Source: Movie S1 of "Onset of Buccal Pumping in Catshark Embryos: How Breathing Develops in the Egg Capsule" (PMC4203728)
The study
The authors raise eggs of captive cloudy catsharks (Scyliorhinus torazame) at about 15-16 °C and examine embryos of different sizes. They combine observation of living embryos with histology and 3D reconstruction to follow the development of the structures and movements used for breathing.

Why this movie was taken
It belongs to the kinematic analysis of buccal pumping (rhythmic expansion and compression of the mouth and pharyngeal cavity). It shows one living embryo, 58.6 mm total length, untreated, removed from its egg capsule and filmed under a digital microscope. Single panel, ventral view of the head and pharyngeal region; no fluorescent marker or stain. External gill filaments are elongated gill lamellae that extend out of the gill slits. For analysis the authors took stills every 66.7 ms from the first 10 s of footage and measured mouth opening (upper to lower jaw tip) and head width at the first gill slits. Recordings lasted 1-3 min; the playback speed of this file is not stated. No clock or scale bar in the frames.

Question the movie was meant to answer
How do the mouth and the first gill slits move over time, and how are their movements timed relative to each other?

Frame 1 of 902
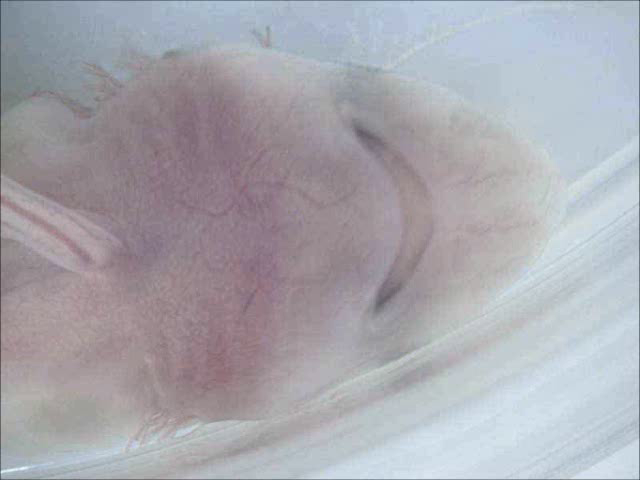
This cloudy catshark embryo is at a stage when breathing can be driven by its own head. In sharks generally, jaw and hypobranchial muscles open the mouth and expand the pharynx, drawing water in; compression of the cavity with the mouth closing then pushes water across the gills and out through the gill slits. Younger shark embryos rely more on diffusion across skin, yolk-sac vessels and external gill filaments. The recording asks whether mouth and first gill slits move rhythmically here, and with what delay between them, since that lag would show how the pump directs flow.

The embryo lies belly up, and its mouth is ajar: the lower jaw stands back from the upper, leaving a crescent gap that is darkest at the corners. One frame cannot say whether the jaw is opening, closing or resting. Behind it, blood colours the broad pharyngeal region through thin, translucent skin, probably reflecting the perfused gills and the heart beneath. Sparse tufts of external filaments still project from the gill slits on both sides, so external exchange surface persists alongside the mouth. The yolk stalk, carrying a blood-filled vessel, still joins the belly just behind the pharynx, so the embryo remains connected to its yolk supply.

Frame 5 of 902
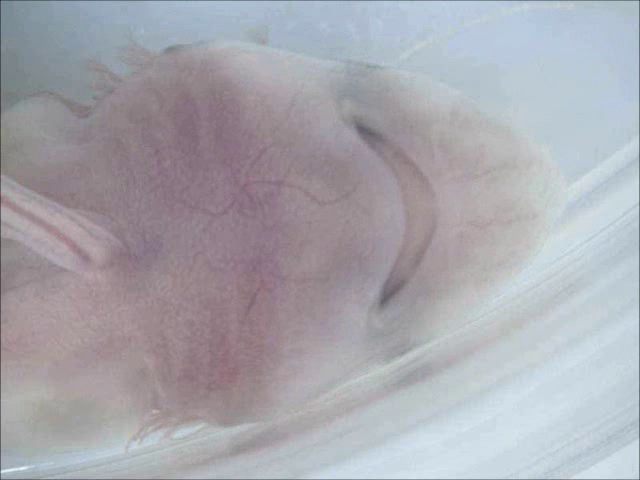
The embryo spreads its gill region while its mouth is held open, so within this brief interval the pharyngeal wall moves more than the jaws. Both flanks move outward at the first slits, together by about 2% of the width there, and the gap between the jaws barely changes. Widening with the mouth open is what a pharynx would do while drawing water in, so this is probably the filling part of a stroke rather than expulsion.

The filaments behind the first slit, on the better-exposed side, splay outward as the wall beneath them swells, while the foremost tuft shortens and blurs against the head. Water leaving the slits could also lift the rear filaments, so their splay alone does not show the direction of flow. The front tuft sits so far forward that it may come from the spiracle rather than a gill slit, as I implied earlier. If so, its withdrawal could reflect water being drawn in there, though it may simply have bent out of view.

A slight body roll could distort the outline, although movement outward on both sides makes that less likely. No full cycle has been seen, so the lag between mouth and gill slits remains undetermined.

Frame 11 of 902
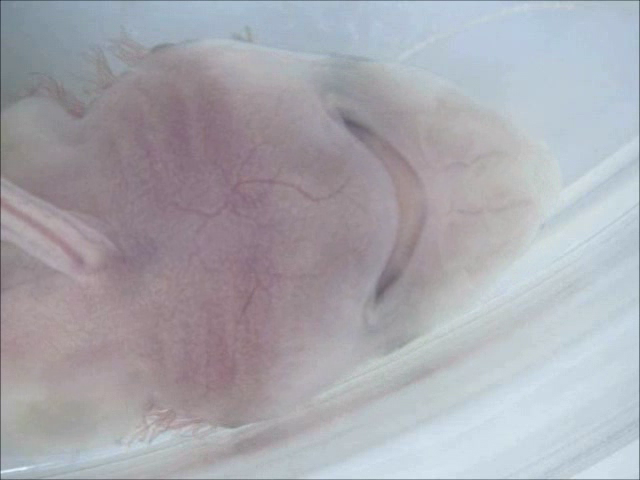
The embryo is just beginning to close its mouth, and its gill filaments lift as it does so. The gap between the jaws has narrowed by about 15%, while the gill region is still spreading by another percent or so. The rearmost tuft, which lay flat along the flank, rises into a loose brush, and on the opposite side the trailing filaments gather into a curled bunch. These filaments have no muscle that would explain such coordinated movement, so a change in water flow is the likeliest cause. With the jaws starting to approach, this is probably the first water leaving the slits, although a rebound after inflow stops would look similar.

The foremost tuft changes too, standing out sharply from the head again, which fits a shared flow cycle but does not settle whether it arises from the spiracle.

The whole head slips slightly back, with the jaws, throat vessels and yolk stalk moving together, as the rear filaments lift. That may be recoil from the pumping effort, but could be ordinary body movement. The jaws are starting to close while the flanks still widen, a first hint that the two are out of step, but their lag remains unknown.

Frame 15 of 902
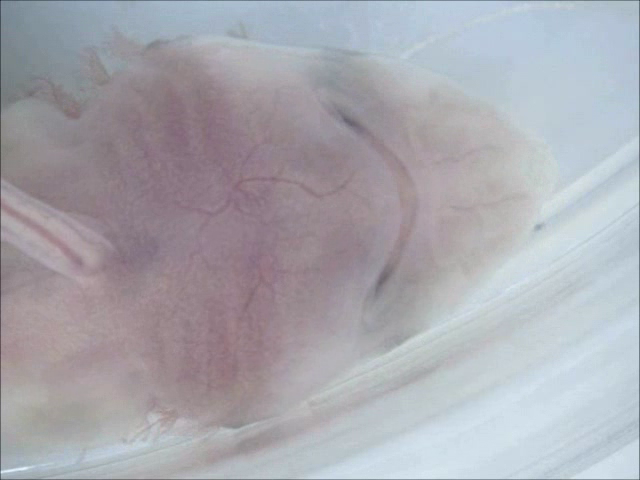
The embryo is now closing its mouth in the first clear jaw stroke so far. The gap between the jaws shrinks to roughly half its width of a few frames earlier and its dark corners narrow. The upper jaw and snout draw back while the throat vessels edge forward, so the jaws are approaching each other rather than the whole head simply shifting. In sharks, the jaw adductor drives closure and branchial constrictors compress the pharynx; the adductor is probably at work here, while the gill region shows no compression yet.

Water seems to leave the gill slits. The curled filaments on one side straighten into a trailing strand, and those opposite spread outward and blur. Gape is already narrowing while the trailing bunch is still curled, so jaw closure appears to precede the stronger outflow, as a front-to-back pump would require. The gill region is still broad, widening by about 1%, mostly on one side, which a small roll could produce. The order fits pumping, but the lag in gill width still needs a complete cycle.

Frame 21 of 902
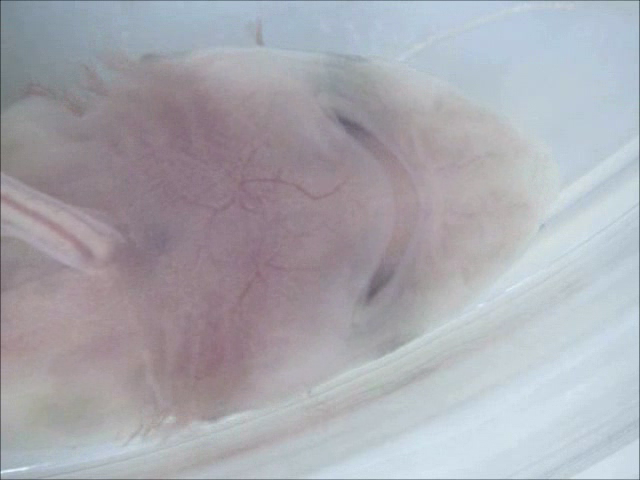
The embryo is shifting from expulsion to refilling: its gill region narrows first, then its mouth reopens. Both flanks draw inward at the first slits, by about 5% of the width in all, and most of that comes before the gape clearly grows. Because the two sides retreat together, the earlier bulge was probably real widening rather than a roll. Narrowing while the jaws are still close together is probably the branchial squeeze that drives the last water out; the gill flaps should then settle as the jet fades. Sealed slits would let the next expansion draw water through the mouth instead of backward over the gills.

The jaw margins then separate and the dark corners enlarge, with the lower jaw drawn slightly back, perhaps by hypobranchial muscles such as the coracomandibularis or by recoil of the jaw and pharynx. The rear filaments have settled closer to the flank, consistent with weaker outflow.

The foremost tuft stands out longest as the flanks narrow, having been short when they were spreading with the mouth open. That fits water passing in and then out at a spiracle, although inward-moving flanks could also simply uncover it. Mouth and gill width are clearly out of phase, but the lag still needs repeated cycles.

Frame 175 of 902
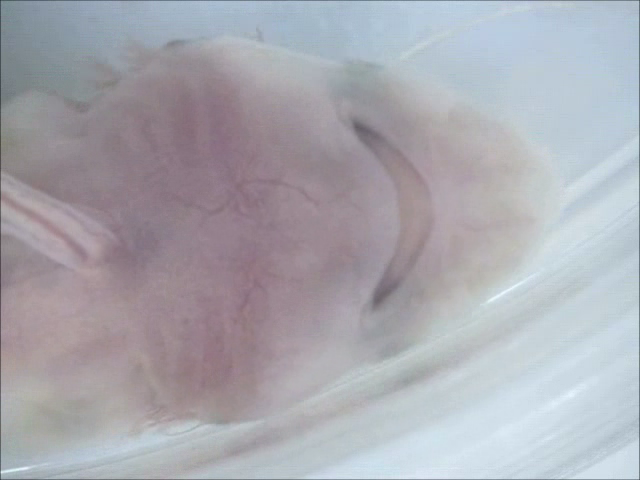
The embryo sustains a regular buccal pump: its mouth still closes and reopens about once every 20 frames, and each stroke is followed by gill-region movement. The jaws start wide apart, approach until only a narrow crescent remains, then separate again; closing and opening take similar times. The flanks stay broad through much of closure and become narrowest only once the mouth is already reopening, so gill width trails gape by roughly a quarter cycle. This lag probably reflects water reaching the gill chambers and pushing the flaps outward before branchial compression and outflow finish. The mouth never visibly seals, so oral valves or the pressure difference may limit backflow.

The foremost tuft is shortest around widest gape and extends near closure, which again fits spiracular inflow and later expulsion, although flank movement could also hide it. The similar rhythm points to steady ventilation rather than a brief struggle, though playback speed leaves its true rate uncertain.

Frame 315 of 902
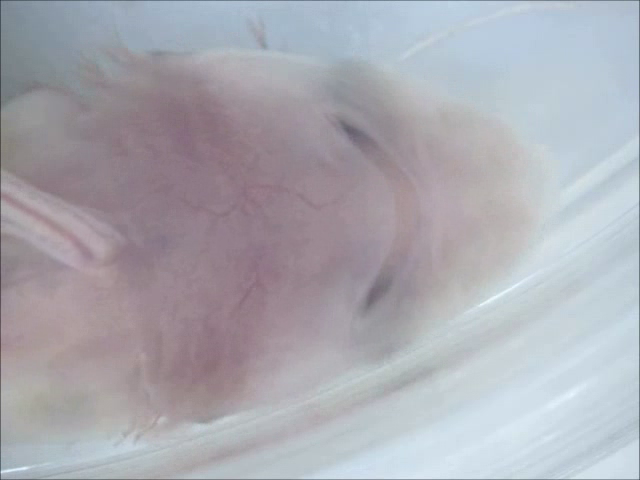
The embryo keeps ventilating with the same pump even while its head bends to one side. Between about frames 225 and 270 both flanks shift together toward the better-exposed side, by about 2% of the gill width on average, while the distance between them stays the same and the yolk stalk base hardly moves. The mouth still closes on schedule, near frames 225, 245 and 267, but opens about a fifth less wide in the two cycles between. The bend is probably a postural movement laid over breathing; the smaller gape may be real or foreshortened by the turned head. An undisturbed rhythm suggests a stable generator, probably in the hindbrain as in other fishes.

Afterwards the mouth again opens, stays wide briefly, closes and begins to reopen in about 20 frames. The gape is narrowest while the gill region is still broad, and the flanks draw in only as reopening begins, so the lag proposed earlier recurs. During closing the snout and upper jaw move back toward the lower jaw, so this is not a lower-jaw movement alone. The snout vessels stay clear through closure and blur as the mouth reopens, so any head tipping belongs mainly to reopening. At the narrowest gape, dark spindle-shaped gaps persist at both corners while the middle nearly closes, so some leakage there seems possible. The foremost tuft again projects near closure, as before.

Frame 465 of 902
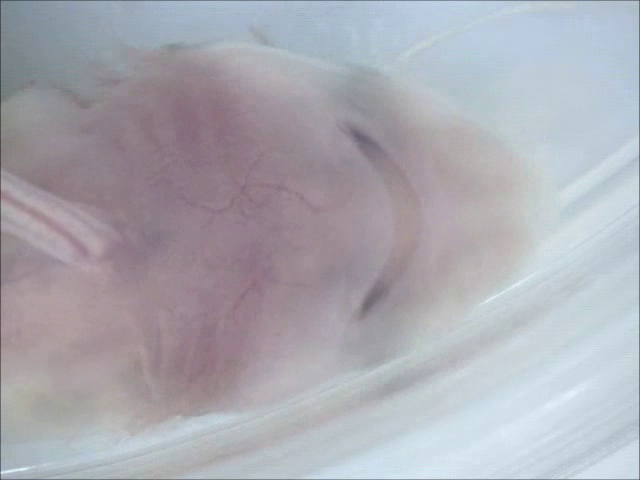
The embryo keeps the same pump running with no visible sign of fatigue: one mouth cycle still takes about 20 frames, and the yolk stalk and throat vessels look unchanged. The mouth stays wide for roughly half the cycle, then narrows over about five frames and reopens about as quickly. A long open phase would give water time to enter before a brisk compression. The gill region remains broad at narrowest gape and draws in as reopening starts, so the lag persists.

The branchial skeleton now shows its part in the stroke. Fine transverse bands behind the jaws, probably gill arches and septa seen through the skin, stand apart on both sides while the mouth is wide, and stay distinct through closure. They blur on the better-exposed flank only as the mouth reopens and the flanks draw in, then return once the gape is wide. The arches may crowd together during this late compression, matching the delayed narrowing of the gill region. The bands on the other flank stay visible at the same moment, however, so a slight tilt or roll out of focus could contribute. The mouth again narrows without visibly sealing, so some leakage remains possible.

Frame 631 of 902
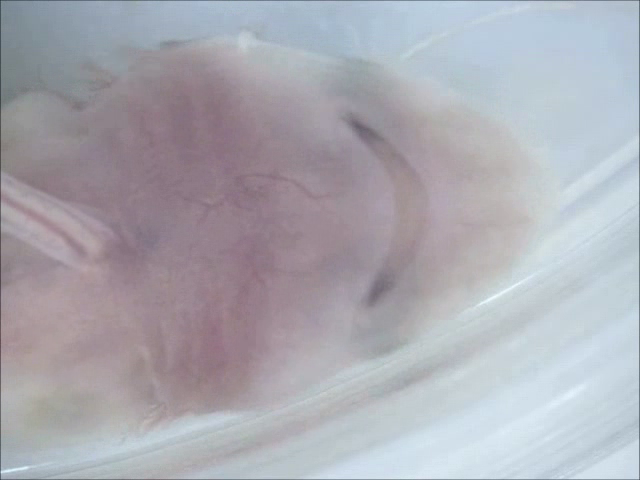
The embryo keeps ventilating at about 20 frames per cycle, so its pump shows no obvious slowing. The mouth holds wide, narrows to a slit without sealing, then reopens within about five frames. The gill region broadens during the open phase, stays broad through closure, and draws in as the mouth reopens, preserving the gape-to-gill lag.

Fine filaments emerge briefly beside the mouth corner on the less-exposed side around narrowest gape and are gone once the jaws are well apart. Their timing matches the foremost tuft seen on the other side, so an outflow pulse probably flicks both outward, although the opening they come from remains unresolved. A pale particle has drifted in from the open water since about frame 547 and now overlies the better-exposed tuft. The tuft's filaments still stand out beside it, so the tuft itself has not changed, and the particle did not come from the embryo.

The snout vessels stay fairly sharp through closure and blur during reopening. Any head tipping therefore accompanies reopening, which gives little support to flexion as the means of closing the mouth.

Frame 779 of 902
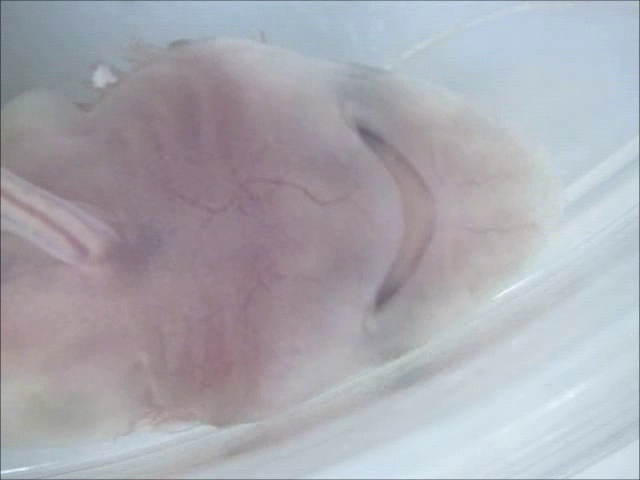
The embryo is still running the same pump, about 20 frames per cycle with the same lag: the gill region stays broad as the gape narrows to an unsealed slit, and draws in as the mouth reopens. The yolk stalk and throat vessels look unchanged, so there is no visible sign of fatigue or circulatory change.

The pale particle has drifted tailward past the gill region to the rear filaments, by about 5% of the gill width per cycle. It slows around closure and never leaps outward with the strokes, so it reports a slow drift of the surrounding water rather than a jet from the slits.

The rear filaments trail farthest during closure, whereas the foremost tufts peak on both sides at or just after narrowest gape, as the flanks draw in. This matching, paired motion fits openings such as spiracles, but the later timing suggests that a single simultaneous outflow pulse does not move every filament. Gill outflow may begin with jaw closure, while the later squeeze of the pharynx pushes some water out in front, although flank movement could also expose the tufts.

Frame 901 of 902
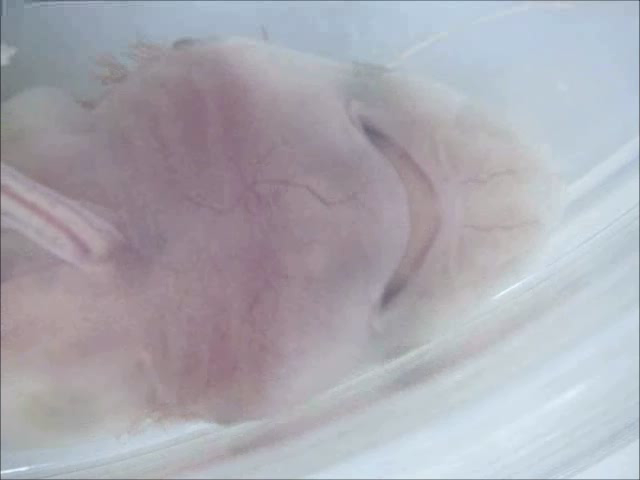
The embryo completes another pump stroke at the same pace, about 20 frames per cycle, so the rhythm holds to the end of the recording. The jaws stay wide, close to an unsealed slit within about five frames, and part again. The gill region is still broad at narrowest gape, then draws in during reopening, repeating the mouth-leads-gills order.

The foremost filaments emerge on both sides late in closure, stand out most at or just after the narrowest gape, and on the less-exposed side are gone within a few frames as the mouth reopens. This fits a brief outflow late in compression, probably through the spiracles, although inward-moving flanks could also uncover them.

The rear filaments become hard to see on both flanks during reopening, then partly reappear on the better-exposed side. Falling pharyngeal pressure may draw them against the slits, but head tilt could hide them. The pale particle has drifted tailward, clear of the filaments, at a slow pace without outward jumps, so it gives no evidence of being carried by gill outflow.

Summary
The embryo ventilates itself with a rhythmic buccal pump while still attached to its yolk stalk and carrying external gill filaments. In this species external gills are longest before the last embryonic stages and then regress, as internal gills take over (PMC11291541). Its mouth stays wide for about half of each cycle, narrows over about five frames to an unsealed crescent, then reopens about as fast. The gill region stays broad through closure and draws in, by about 4%, as the mouth reopens. Jaw adductors and branchial constrictors probably drive this, as in other sharks. Gill filaments lift and trail as the mouth closes (frames 5-15), probably because water is leaving the slits.

The mouth closes 43 times in 902 frames, once every 20.8 frames with little variation (standard deviation about one frame), and no closure is skipped. The flank sampled by the kymograph seems to depart from its pattern at about frames 225-270, but that is a sideways bend of the head: both flanks shift together, the width between them is unchanged, and the mouth keeps time. If the file runs at the 66.7 ms sampling interval, which is unconfirmed, a cycle lasts about 1.4 s and the movie about one minute.

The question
The movie answers this clearly for order and rhythm, but only partly for exact timing. Mouth and first gill slits move at the same frequency but out of phase, with the mouth leading. At frame 15 the jaws have closed while the flanks remain broad; by frame 21 the flanks have drawn in and the mouth is reopening. The same order recurs near frames 175, 315, 465, 631, 779 and 901. Gill width usually reaches its minimum four to six frames after gape, about a quarter cycle or 0.3-0.4 s at the assumed rate. Unknown playback speed, head tilt and one partly hidden flank prevent a more precise lag, and water flow is inferred rather than seen.

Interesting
1. The embryo bends its head sideways at about frames 225-270 without losing the breathing rhythm. Closures stay on time, but the mouth opens about a fifth less wide. I am confident of the shift and of the unbroken rhythm; whether the smaller gape is real or foreshortened is open. The authors also filmed lateral head movement in a younger embryo (Movie S2), so this bend could be a remnant of that behaviour, which is a guess. Filming from two angles with buccal pressure would separate posture from breathing.

2. Paired filaments in front of the gill tufts stand out at or just after narrowest gape and withdraw as the mouth widens (frames 175, 779, 901). They may pass through the spiracles, which would then take in and expel water. A separate tuft also lies in front of the gill tufts in the younger embryo of Movie S2. The timing is fairly secure; the opening is not, and flank movement could uncover the filaments. Lateral filming with dye and histology would test this.

3. The gill region draws in within about six frames but takes ten or more to broaden again, on average over the movie. Active constriction followed by elastic recoil of the branchial skeleton could produce this. The asymmetry is fairly secure, since it appears in the width between both flanks; the mechanism is a guess. Recording constrictor activity and measuring passive recoil in anaesthetised embryos would test it.

